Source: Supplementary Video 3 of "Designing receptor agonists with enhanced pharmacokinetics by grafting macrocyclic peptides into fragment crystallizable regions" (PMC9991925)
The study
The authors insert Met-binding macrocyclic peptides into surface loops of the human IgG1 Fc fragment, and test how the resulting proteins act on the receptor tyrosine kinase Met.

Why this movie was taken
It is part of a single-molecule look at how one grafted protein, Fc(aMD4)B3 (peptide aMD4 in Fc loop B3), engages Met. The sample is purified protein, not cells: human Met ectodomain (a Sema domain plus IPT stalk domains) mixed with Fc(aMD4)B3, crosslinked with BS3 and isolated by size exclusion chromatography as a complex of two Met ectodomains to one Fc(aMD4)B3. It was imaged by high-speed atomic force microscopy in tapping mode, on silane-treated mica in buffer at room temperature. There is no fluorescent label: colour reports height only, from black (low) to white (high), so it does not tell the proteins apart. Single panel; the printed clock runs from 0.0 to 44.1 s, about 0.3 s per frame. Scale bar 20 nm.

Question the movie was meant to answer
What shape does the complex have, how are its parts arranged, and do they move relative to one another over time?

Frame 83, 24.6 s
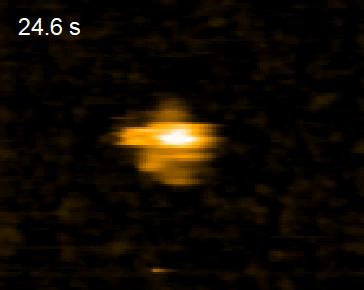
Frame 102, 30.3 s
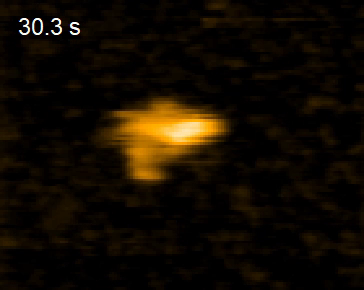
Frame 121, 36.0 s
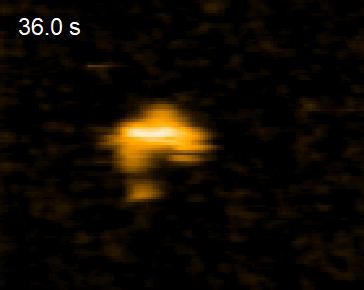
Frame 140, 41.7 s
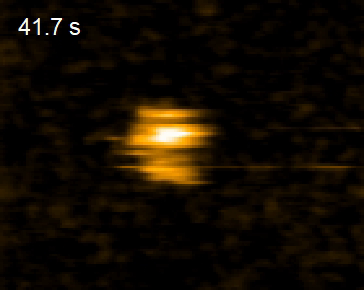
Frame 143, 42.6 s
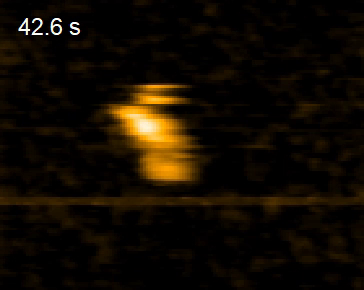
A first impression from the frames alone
Limb 'jumps' may be handovers between two limbs, because two low appendages coexist at the switch. Seen: around the two largest limb relocations, low material is present on both sides at once. At 24.6 s two low lobes lie under the tall band. At 25.2 s a low lump remains on the usual side while a separate bead lies under the core. At 41.4 s a pointed arm on the usual side coexists with a new short lobe under the tall domain. Inference: the notes read these as one limb swinging or folding under. The alternative is that one Met stalk lifts or folds as the second one settles on the mica. The sample should contain two stalks, yet usually only one clear limb is visible, so alternating visibility could account for the missing one. The 6.0-6.3 s knob relocation could be the same kind of event. If so, the single-limb swing range in the notes is overestimated.

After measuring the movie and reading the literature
Two low lobes: probably one bent Met stalk
In one imaged pair of Met receptors, the two low lobes seen at about 25 seconds look like two beads of one curling stalk, so an exchange between two stalks is not needed there, although a sudden jump at about 41 seconds cannot be settled.

The question is whether the low limb under this Met-Fc complex jumps because one stalk swings, or because one stalk leaves as another arrives. Three tests that would settle it cannot be run here: raw height lines, a tagged stalk and a 1:1 complex. Everything below is one complex in one movie.

The two lobes at about 25 s are real. They look like one curling limb: a proximal bead stays near its usual place while a distal bead moves beneath the core. The ridge from distal bead to core passes by the proximal bead in 6 of 9 frames when lobes are picked automatically and 9 of 9 when seeded by hand. It does so in none of 16 synthetic frames with a pasted second limb, which had spacings of 5.2-10.4 nm. Frames 81 and 89 failed the automatic test and frame 83 could not be tested. The saddle between beads helps at wider spacing but not at about 5 nm. The straight limb of frames 133-137 has the same beads.

Low volume in frames 83-89 is 30.5-44.2, inside the usual 30.3-46.9 and below the 52.9-65.2 expected for a full extra limb. A short extra limb would be harder to see. A perfect handover would conserve volume, so this test speaks only against two full limbs at once.

The 41 s jump is weaker. The limb shifts about 8 nm in one frame and its old place is empty, so neither swing nor handover is seen in progress. The pointed arm is not simply the old limb: both coexist in frames 133-137, and the arm remains in 138. Frame 139 is ambiguous, and frame 142 reaches a volume of 54.3, which goes against my reading. At 6 s, frame 21 also shows the knob and a faint lump together.

A handover was proposed to explain a missing second stalk. A low nub opposite the limb accompanies it in 66 of 81 frames. That the nub is the second stalk is inferred; the authors draw two stalks in all five Fig. 3e panels, and the same dark stalk on both sides of the 6 s event. Single Met also makes hooked tails, one of the first reader's refuting conditions.

The paper already reports flexible stalks, and cryo-EM of Met with HGF leaves IPT3-IPT4 unresolved. I read this as ordinary stalk bending, with a handover unsupported but not excluded (about 15%).

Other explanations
1. Handover between stalks, about 15%, chiefly at 41 s or 6 s. For: one-frame jump, new lobe taller at first (G 161 versus 133), frame 142 volume 54.3, frame 21 lump. Against: a second-stalk candidate is already visible, no two-limb geometry at 25 s.
2. Line-scan aliasing, about 20% as a contributor: streaks in frames 81, 83, 89, 139, 140; unlikely to make the clean hook of 85-87.
3. At 41.4 s the arm is the old stalk folding up, about 15%. Against: arm and limb coexist in frames 133-137, and the authors draw a similar left-pointing body at 9.3 and 11.1 s as Sema. Frame 139 leaves it open.
4. Short second stalk tucked beside the first at 25 s, about 10%: a half-length addition raises volume only to 46-51, close to the range seen.
5. Loose debris, under 5% at 25 s; less excluded for the early knob.

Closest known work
Nearest: PMC9991925 (source, opened by keyword): same molecule and movie; flexible stalks, both drawn at once. Left over here: the bead-path, volume and coexistence counts at 24-42 s, which are detail, not a new phenomenon. PMC8249616 (opened by keyword): cryo-EM of c-MET with HGF; IPT3 and IPT4 unresolved, presumably from flexibility, and an outward stalk rotation of about 20 degrees relative to a crystal structure; different ligand, no time series. PMC12226019 (opened by keyword): HS-AFM of a flexible multi-protein ectodomain assembly; different proteins. PMC4785793 (opened by keyword): HS-AFM of flexible condensin coiled coils. PMC7662982 (not opened, abstract only): AFM of HGF shape changes blocked by a peptide.

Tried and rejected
Volume cut at the core's lower edge was unstable (frame 139 gave 4); replaced by a cut below the core centroid. My first synthetic control used a 10.4 nm shift, wider than the real lobes, and on frame 78 picked the wrong peaks; repeated at 5.2-10.4 nm on frames 134-137, which showed the saddle test is weak at 5 nm. Correlation of area above and below the core was -0.27 to 0.21 at most in size either way by segment, no strong alternation. Frames of the main movie are not duplicated; Videos 1 and 2 repeat frames about five times, so distinct frames were counted.

